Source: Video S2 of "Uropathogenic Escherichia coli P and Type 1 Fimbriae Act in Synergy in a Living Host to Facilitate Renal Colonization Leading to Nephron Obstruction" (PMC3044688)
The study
The authors microinfuse E. coli strains, wild type or lacking attachment fimbriae, into single nephrons of surgically exposed kidneys in anaesthetised rats, and follow the infection by live multiphoton microscopy.

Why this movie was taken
It follows a filterable dye in a field with both infected and non-infected tubules, 4 h after infusion of LT004 (pyelonephritis strain CFT073 expressing GFP+, fimbriae intact). Green: bacteria. Blue: cascade blue 10 kDa dextran, infused with the bacteria, outlining the infected tubule in the centre of the frame. Red: 10 kDa dextran, small enough to be filtered by the glomerulus, injected intravenously as a bolus at the start of the movie. Cyan-blue nuclei are probably Hoechst 33342, used elsewhere in the study but not stated for this movie. Single panel; 80 s in total over 78 frames, so about 1 s per frame (the stated 7.2 fps is probably playback speed). No scale bar or clock is seen in the supplied frames.

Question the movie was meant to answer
Where does the injected dextran go over time, and how do infected and non-infected tubules compare?

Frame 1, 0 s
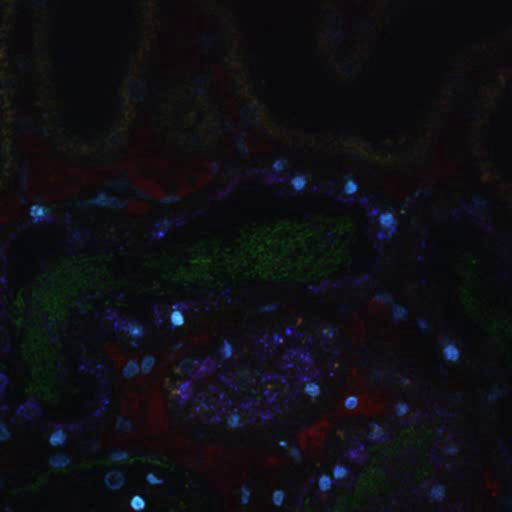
In a nephron, the glomerulus filters plasma into the proximal tubule, whose epithelium reclaims most of the fluid and takes up filtered molecules by endocytosis, while peritubular capillaries run between the tubules and carry the reabsorbed fluid away. A 10 kDa dextran passes the glomerular filter freely, so an intravenous bolus tests two things in turn: whether blood reaches the capillaries beside each tubule, and whether filtrate then flows through that tubule's lumen.

Four hours into infection, the central nephron is heavily colonised: GFP+ bacteria fill much of its lumen, and further loops to the right and lower right also hold bacteria, perhaps as parts of the same convoluted nephron. Its epithelium carries cascade blue dextran in small puncta, probably endosomes that took up the co-infused dye. The oval profile packed with puncta below is probably a tubule wall cut tangentially. The upper tubules contain no visible bacteria, have open, dark lumens and show only faint, probably intrinsic, epithelial fluorescence.

Red signal is already present in the spaces between tubules, consistent with capillary plasma, and absent from every lumen. It could be early bolus or residual dye, so this frame serves as the pre-filtration baseline and does not yet tell us about flow in either tubule type.

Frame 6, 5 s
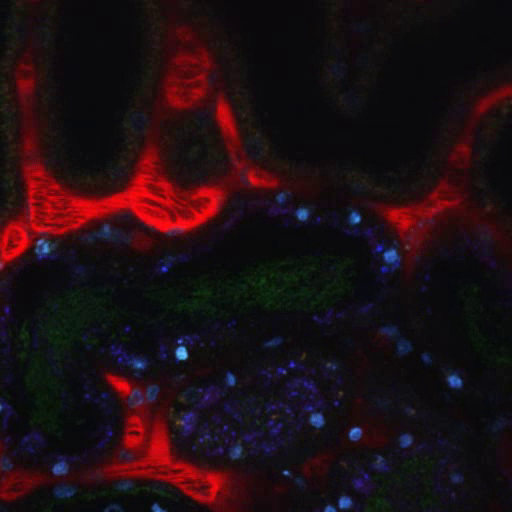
The bolus reaches the peritubular capillaries and fills them in about two seconds. Plasma brightens abruptly at 4 s in vessels beneath the upper tubules and at lower left, then by 5 s more strongly along the right-hand branches. Dark streaks within the bright plasma are probably red cells, which exclude dextran and are drawn out by flow during the scan, so these vessels are perfused.

Perfusion is uneven around the infected nephron. Capillaries along its upper side and at lower left fill, but the small vessel profile just above its wall and those to the right of the puncta-filled oval stay as dim as before. They may be slow, fed later, or blocked; clotting of peritubular capillaries has been reported in this infection model. The baseline red signal stayed flat until 3 s, so it was probably residual dye rather than early bolus.

Every lumen, infected or not, is still dark: filtrate carrying the dye has not yet arrived, so the tubules cannot be compared.

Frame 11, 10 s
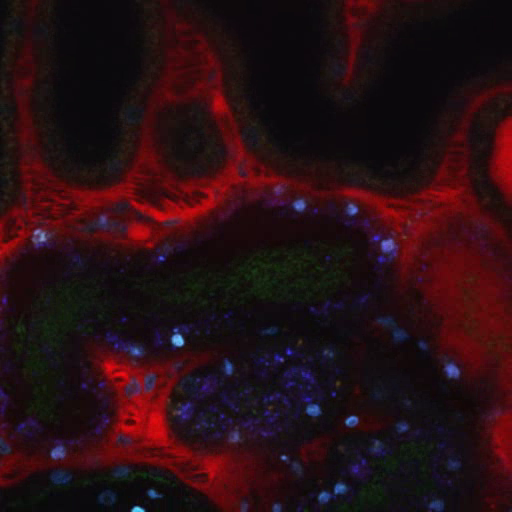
Filtrate now reaches the first tubules in view. From about 7 s, dextran brightens steadily inside the right-hand loop, around its GFP+ bacteria, so at least one colonised segment probably still receives filtered fluid. By 9-10 s an apparently bacteria-free lumen at the right edge fills even more brightly. The large upper lumens stay black, probably because they lie farther along their nephrons, so darkness alone does not yet mean blockage. The central infected lumen gains only a faint haze by 10 s, which could be early filtrate or out-of-focus signal.

Plasma signal fades by 10 s as the bolus's first pass wanes, while dye spreads around the vessels and outlines nuclei in the lower-left space, consistent with leakage through fenestrated capillaries into the interstitium.

The small vessel above the central tubule's wall fills at 6 s, so it was fed late rather than blocked. The profiles right of the puncta-filled oval remain dim, which strengthens the case for poor local perfusion, without showing clotting.

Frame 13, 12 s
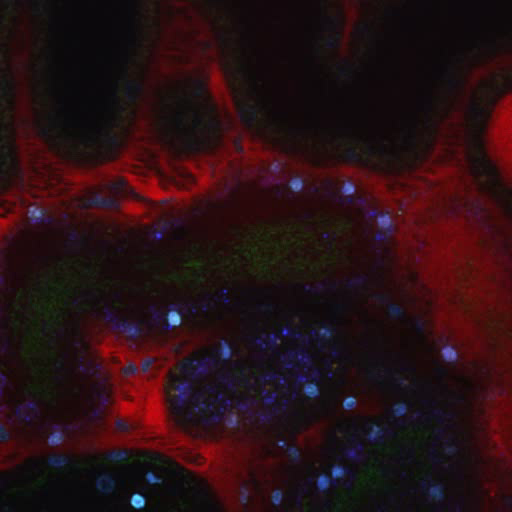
Filtrate is probably entering the central infected lumen, later and more gently than the right-hand infected loop. The dextran haze deepens from 10 to 12 s, both in the clear fluid beside the bacteria and among the GFP+ cells. It is strongest at the end next to the right-hand loop and weakest toward the left bend, as if dye were advancing along the lumen. Out-of-focus vessel light explains this less well, because the upper-left lumen and the tubule at the bottom, also bordered by bright capillaries, remain black. The bacterial mass shows no net displacement, so fluid probably passes around or through it.

The epithelium on the capillary side of this loop is already brighter than the lumen and grades away from the vessel. Dye may therefore be entering that wall from the interstitium, and leakage across it could add to the luminal haze; blur from the vessel also contributes.

The right-hand infected loop is about twice as bright. If it belongs to the same nephron, it would lie upstream, with the central segment receiving the same dye pulse later.

Plasma signal has fallen well below its first-pass peak, while dye persists around the interstitial nuclei. The profiles right of the puncta-filled oval stay dim.

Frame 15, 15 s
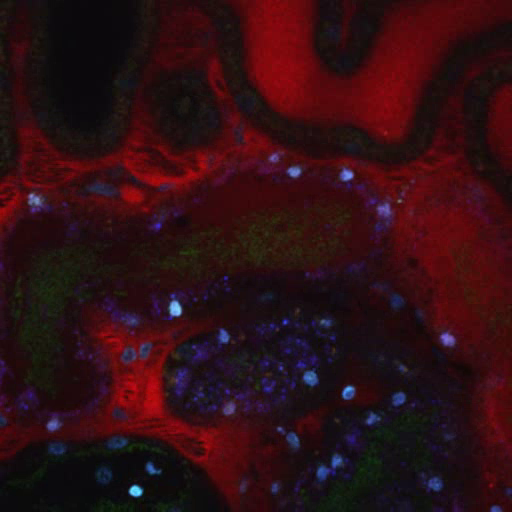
The large upper-right loop, with no visible bacteria, now receives its dye pulse as a fast front, the behaviour expected of brisk bulk flow through an open tubule. Its lumen holds only a trace of dextran at 12 s, is dim along its length at 14 s and bright in both limbs by 15 s. This supports the earlier guess that its darkness reflected transit time along the nephron, not blockage. The dye stops sharply at an unstained epithelium, so it is confined to the lumen; one bright point at the luminal edge of the lower bend is too little to call uptake.

The central infected lumen is filling too, but as a slow ramp. Dye began to appear there earlier, and its haze keeps climbing steadily over the same seconds, first in the part beside the right-hand loop and last toward the left bend. A gradual, low rise fits filtrate advancing slowly past the bacteria, though an upstream segment could also be spreading the pulse, and leakage across the wall is not excluded.

The right-edge lumen is already dimming, probably as dye-poor filtrate follows the peak. The right-hand infected loop has also passed its peak. The upper-left and bottom tubules remain dark.

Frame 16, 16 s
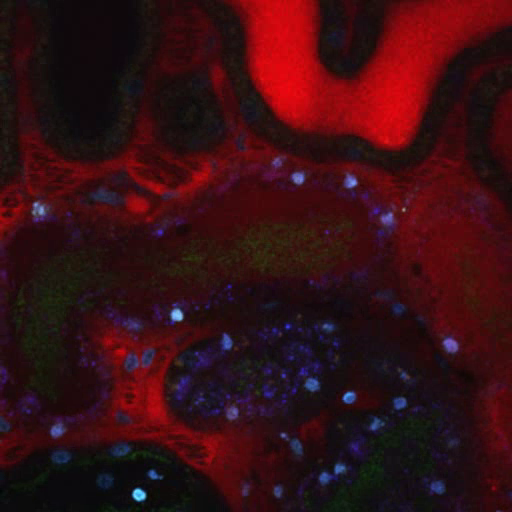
The upper-right loop, with no visible bacteria, is now filled by the dense part of its filtrate pulse. Within one second its luminal dextran jumps again, becoming brighter than the plasma in nearby capillaries. Two processes probably combine: this filtrate left the glomerulus when plasma dye was near its peak, whereas plasma has since cleared, and the proximal tubule reabsorbs water while most dextran stays behind, concentrating it. The wall stays sharply unstained, so the dye is still confined to the lumen, and a few seconds is probably too short for endocytosis to show.

The central infected lumen keeps rising over the same second, in small steps, while the upper-right loop gains several times more. It is receiving dye, then, but as a low, spread-out wave. Reduced flow, spreading of the pulse upstream, or too little water reabsorption to concentrate it would each blunt the rise.

The right-hand infected loop continues to dim, as does the right-edge lumen, suggesting dye is being washed onward rather than trapped. The upper-left and bottom tubules remain dark.

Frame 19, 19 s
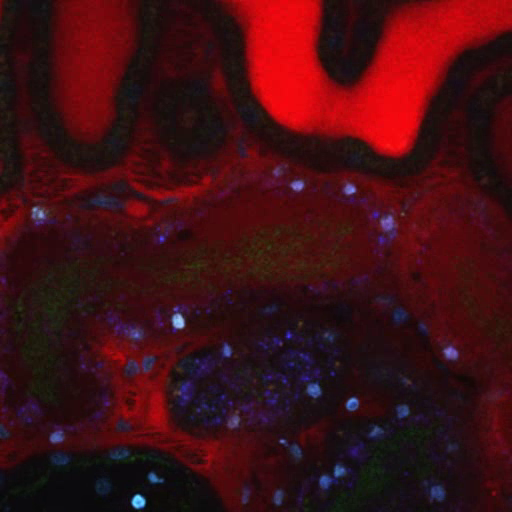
The upper-left tubule, which has no visible bacteria, now receives its own filtrate pulse, so its earlier darkness reflected transit time rather than blockage. Its lumen is almost black at 16 s, faint at 17 s and clearly filled by 19 s, with dye again stopping at an unstained epithelium. Arriving a few seconds after the upper-right loop, it probably lies farther along its nephron, or belongs to one with a longer or slower path. The small round tubule profile between them shows a trace of dye in its narrow lumen at 19 s, too little to call arrival.

The upper-right loop stays very bright, close to display saturation, so any further concentration there cannot be read. The central infected lumen still gains dye, though more slowly than before, and now matches or slightly exceeds the right-hand infected loop, which keeps dimming. This hand-over is what the same pulse moving from one segment to the next would produce, which favours slow through-flow over complete blockage, although their continuity is not seen.

Shifting red-cell streaks show that blood still flows in the vessels beneath the upper tubules. The bottom tubule remains dark.

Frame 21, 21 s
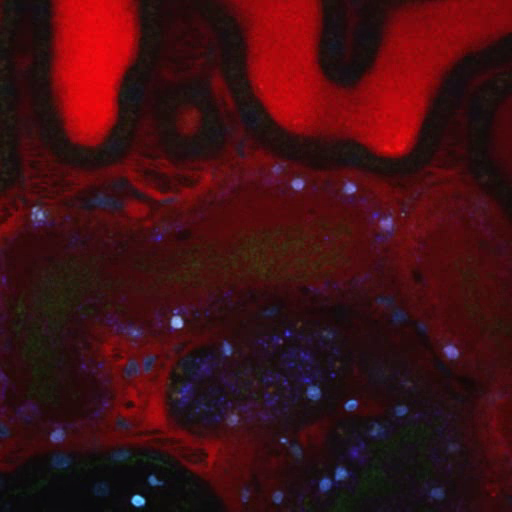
The open tubules now show filtrate both arriving and leaving, which is how flowing nephrons handle a short dye pulse. The upper-left lumen goes from moderate at 19 s to near display saturation by 21 s, while the upper-right loop, bright since 15-16 s, visibly dims over the same two seconds. Dye-poor filtrate is probably pushing the peak onward. Dye lingers longest at the loop's lower bend, perhaps where flow is slower. The two lumens could be successive stretches of one nephron or separate nephrons with different transit times. Dye clearly arrives in the small round tubule, turning the earlier trace into a filled, narrow lumen.

A few bright specks now line the luminal edge of the upper-right loop. They may be early dextran captured at the brush border, but need to persist to count as uptake.

The central infected lumen is levelling off after about ten seconds of filling, at roughly a third of the upper lumens' peak brightness and with no washout yet, as expected of slow or dispersed flow. Its lower wall, still darker than the lumen, is brighter on the luminal side than toward the dim gap beneath. Dye may therefore be entering there from the lumen, though blur from the lumen would look similar. The bottom tubule remains dark.

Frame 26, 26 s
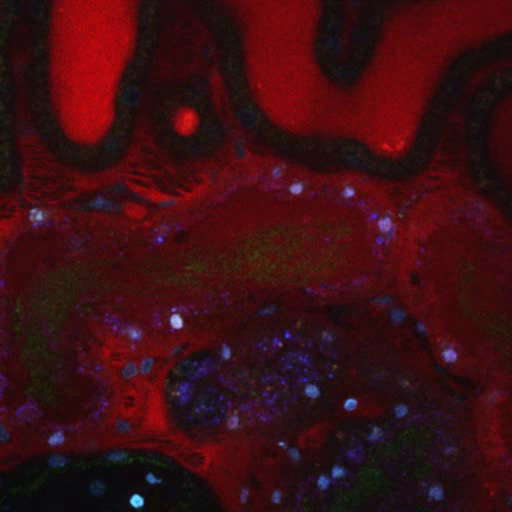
The open tubules are passing the dye pulse onward while their epithelium begins to retain a little of it. The upper-left lumen peaks at 21-23 s and then dims, and the upper-right loop keeps fading, so dye-poor filtrate now follows the peak through both. The small round tubule brightens until about 24 s and then levels off, as expected of a later point on a flow path, in the same nephron or another.

At the upper-right loop's lower bend, the fluid dims to match the rest, but bright specks stay at the luminal edge and stand out more clearly. Slow flow alone therefore does not explain the lingering dye noted earlier. The specks are probably dextran held at the brush border or in early apical endosomes, which cannot be distinguished here.

Infected epithelium is taking up dye in a different way. The right-hand loop's wall now outshines its emptying lumen, the lower wall of the central loop nearly matches its own, and the puncta-filled oval starts to stain. Its dark lobe stays unstained. The central lumen holds a plateau without washout, which still favours slow or dispersed flow.

Red-cell streaks keep changing in vessels beneath the upper tubules, so perfusion there continues. The bottom tubule remains dark.

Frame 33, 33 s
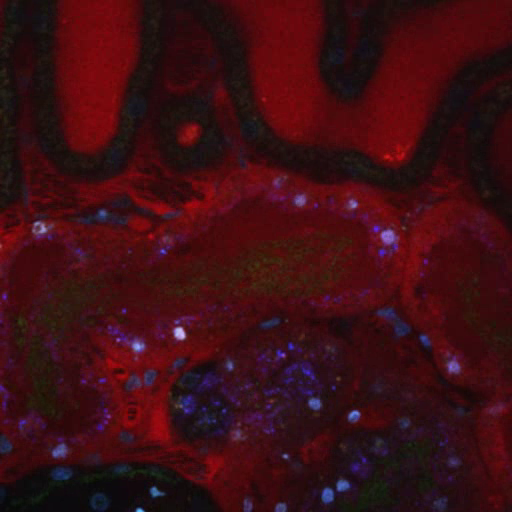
The unobstructed tubules keep clearing their filtrate pulse in the order they received it. The upper-left lumen loses dye steadily from 26 to 33 s, falling to nearly the level of the upper-right loop, which fades more slowly on the tail of its pulse. The small round tubule, filled last, loses about a third of its brightness, so its pulse is washing out too.

The specks at the upper-right loop's lower bend persist as the fluid fades, which supports apical capture.

Infected epithelium handles dye differently: the walls of the central and right-hand loops carry diffuse dextran, now at or above the level of their lumens, while the upper epithelia stay dark beside similarly labelled capillaries. Dye may be entering damaged cells or the spaces between them. The wall facing the bright capillaries could load from the interstitium, but the lower wall adjoins a dimmer gap and has filled gradually from its luminal side, so entry from the lumen is also possible.

The central lumen remains a nearly constant haze, without the washout seen above. Red-cell streaks still shift beneath the upper tubules, and the bottom tubule remains dark.

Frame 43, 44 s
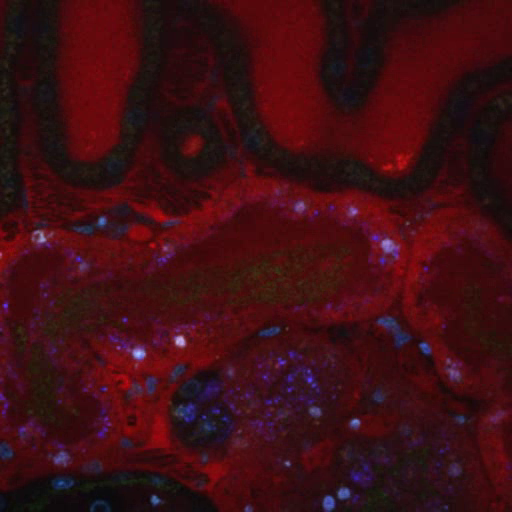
Dextran keeps building up in the infected epithelium while the open tubules continue to clear it. From 33 to 44 s the walls of the central and right-hand loops both brighten gradually, most where the two adjoin. The dye ends sharply at the luminal edge, so blur from nearby vessels explains it less well. Nuclei in the upper wall soften over the same interval, so a change of plane may exaggerate the gain. The lower wall of the central loop now outshines both its lumen and the gap beneath, so simple equilibration with either does not explain it. Dye may bind inside injured cells, or spread along the wall from the perfused side.

The puncta-filled oval also gains diffuse dextran, as a tangentially cut infected wall would, but the dark lobe beside it excludes the dye despite its cascade blue puncta. Barrier loss may therefore be patchy.

The central lumen stays a flat haze. Both upper lumens and the small round tubule dim slowly, their cell bodies still unstained. Captured dextran specks at the upper-right loop's bend become more prominent, and a few faint ones now appear near the upper-left tubule's lower end. The bottom tubule remains nearly dark: it may be a later segment or lack flow.

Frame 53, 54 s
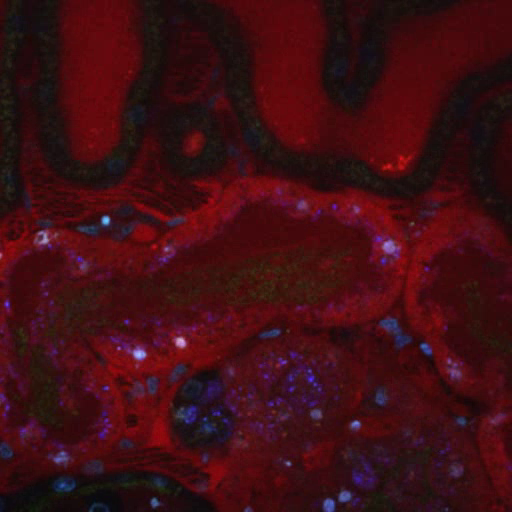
The epithelia continue to diverge: intact cells concentrate filtered dextran at their apical surface, while infected cells stay diffusely loaded. At the upper-right loop's bend, the specks merge into a brighter cluster as the fluid dims slightly. Further specks show along this wall and in the upper-left tubule, so capture is not confined to the bend. The cell bodies behind them remain unstained, as expected of early endocytic uptake with the barrier intact.

The central loop's wall brightens only slightly, perhaps because dye entry is nearing balance with the interstitium. Small dark spots within the stained lower wall could be organelles excluding cytosolic dye, which would favour entry into cells, but noise is possible. The central lumen stays a flat haze, so no substantial leak into it is evident, and the dark lobe still excludes dye.

Red-cell streaks keep shifting beneath the upper tubules. The bottom tubule may show a first trace of dextran, too faint to call arrival.

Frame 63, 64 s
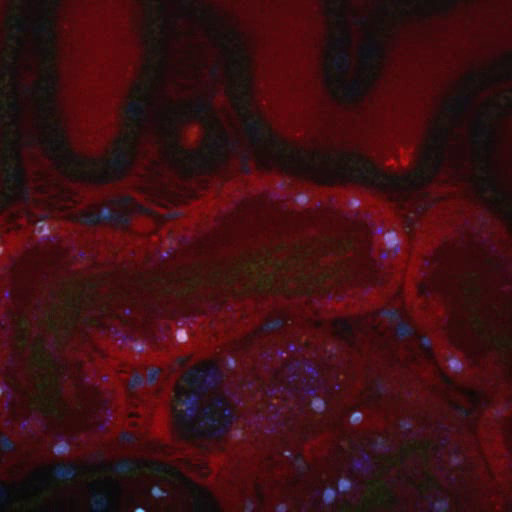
The system is settling into a slow phase, with dextran retained by both epithelia for different reasons. At the upper-right loop's bend, the apical cluster stays bright and becomes more sharply branched while luminal fluid dims slightly. This fits continued surface capture, but the tissue shifts and the focal plane changes slightly, so its growth cannot be measured. Cell bodies behind it still exclude dye.

The central loop's wall no longer brightens clearly, so dye entry may be nearing balance. Compact, bright nuclei come into sharper focus within this stained wall, unlike the faint nuclei of the upper tubules. That suggests injured cells with condensed chromatin or better access for a nuclear dye, though neither is proven.

The central lumen dims very slightly, and faint dextran wisps keep nearly the same place among the GFP+ bacteria, consistent with sluggish fluid. In the vessel beside the dark lobe, which still excludes dye, the dark red-cell profiles change in number and arrangement from second to second, so blood still passes there. The bottom tubule's trace is strongest near the perfused space and nearly absent away from it, as seepage or blur would be, so it is not a filtrate pulse.

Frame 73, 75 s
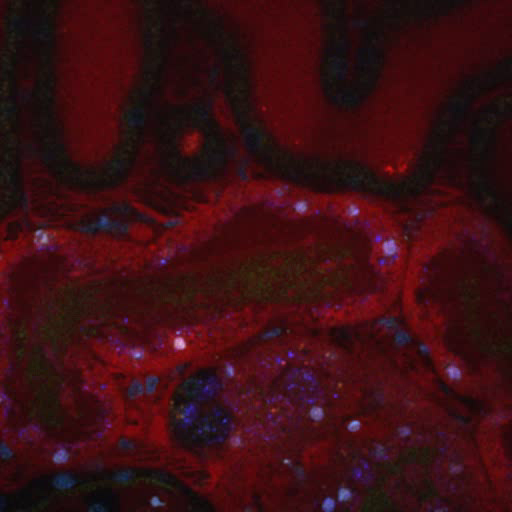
Both tubule types now hold a slow, near-steady state. The open upper lumens dim only a little further, as expected of the tail of a filtered pulse now following the slow decline of plasma dye, and their cell bodies still exclude dextran after about a minute of contact. The apical cluster at the upper-right loop's bend persists but looks smaller and less branched, so its sharper shape at 64 s was probably partly focus rather than growth.

The central loop's wall stays loaded without clear gain. Its lumen has declined only slowly while the upper lumens emptied, so the two are now almost equally bright. The infected segment therefore differs in having had no tall pulse and no quick washout, rather than in lacking dye. Dextran wisps remain among GFP+ bacteria that show no net displacement; slow exchange is likely, and stillness alone does not prove blockage.

Red-cell profiles in the vessel beside the dye-excluding lobe keep rearranging, as do the streaks beneath the upper tubules. Blood therefore still reaches the left side of the infected field, whereas the profiles right of the puncta-filled oval show no such turnover.

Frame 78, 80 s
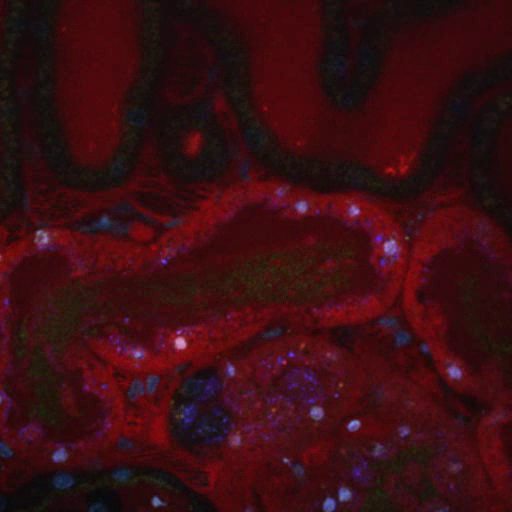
The nephrons stay in their slow late state, with no new event over these five seconds. In the upper tubules, luminal dextran barely changes and the cell bodies still exclude it, so dye remains confined to fluid and apical capture sites. The cluster at the upper-right loop's bend looks branched again, so its apparent shrinkage at 75 s was probably a focal shift rather than loss.

The central loop's wall stays diffusely loaded around its bright nuclei. Small dye-free spots recur in it from frame to frame, making noise less likely and favouring organelles or vacuoles within dye-filled cells. The lumen keeps its dim haze, nearly as bright as the upper lumens now are, and dextran wisps hold their place among the GFP+ bacteria.

Overall, open tubules received a tall pulse, passed it on and captured some dye apically. The central infected segment received a lower, drawn-out wave that hardly cleared, and its epithelium took dye up diffusely, from the interstitium, the lumen or both. Sluggish flow with barrier injury fits best, though the movie does not show what caused either.

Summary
Blood delivers dextran, glomeruli filter it, tubular flow carries it onward, and healthy proximal epithelium retrieves some at its apical surface. The bolus fills peritubular capillaries at 4-6 s, unevenly around the infected nephron. Dye appears in the right-hand infected loop from about 7 s, peaking at 11-12 s, and in a bacteria-free lumen beside it, peaking at 10 s. It then fills the upper-right loop (peak about 18 s), the upper-left tubule (about 22 s) and the small round tubule (about 24 s). The upper lumens lose half their dye within 5-14 s of the peak, while specks of dextran, probably captured, collect along the apical edge of the two large ones.

The central lumen, filled with GFP+ bacteria, fills as a slow ramp from 8-10 s, first at the end nearest the right-hand loop and last at the left bend. It levels off at 20-26 s at about a third of the upper lumens' peak brightness, then loses only about a fifth by 80 s. Its epithelium stains progressively, the capillary side by 12 s and the lower wall from about 15 s, levelling off after 54 s, while the upper cell bodies exclude dye to 80 s. This pattern suggests sluggish, dispersed flow and injured epithelium.

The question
The movie answers the question partly. It clearly shows where dextran goes: capillaries (5 s), then open lumens (15-22 s), then washout with apical specks and unstained cell bodies (54 and 80 s). In the central infected tubule the lumen receives a low, drawn-out wave and hardly clears, and the wall becomes loaded.

A blunted, slow pulse is well supported, but complete blockage is not shown: by 80 s this lumen is nearly as bright as the open ones, and its end-to-end filling favours some through-flow. Leakage across the wall and reduced water reabsorption could also shape it. The right-hand infected loop peaked and dimmed early, so infected segments are not uniform. In the companion movie at 8 h, tubules without visible bacteria brighten strongly while infected ones show no clear pulse, but their walls already hold dye. Segment identities, one field and no uninfected or fimbria-deficient control limit claims about cause.

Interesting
1. A dark lobe beside the puncta-filled oval excludes dextran to 80 s, although the oval stains gradually from about 20 s. It may hold cells with intact membranes, so injury could be patchy, or it may be a separate structure shielded from dye. Moderate confidence. Test with a membrane-impermeant nuclear dye and a z-stack.

2. Dextran loads the infected wall until it outshines its lumen. The wall facing perfused capillaries stains from the vessel side, whereas the lower wall fills from the luminal side and ends brighter than both neighbours. Cells may have lost both barriers and bind dye, or dye may spread along the wall. The staining is clear, the route uncertain. Test with two dextran sizes, one given intravenously and one into the lumen, plus junction staining.

3. A thin GFP line follows the wall of the bottom tubule from 0 s, while bright nuclei lie inside its outline and no dye pulse arrives, only a late trace near the perfused space. This could be a bacterial layer in a non-flowing segment with shed cells or leukocytes, or autofluorescence and tangentially cut wall. Low confidence. Test with spectral imaging, z-stacks, leukocyte labelling and bacterial staining of fixed tissue.

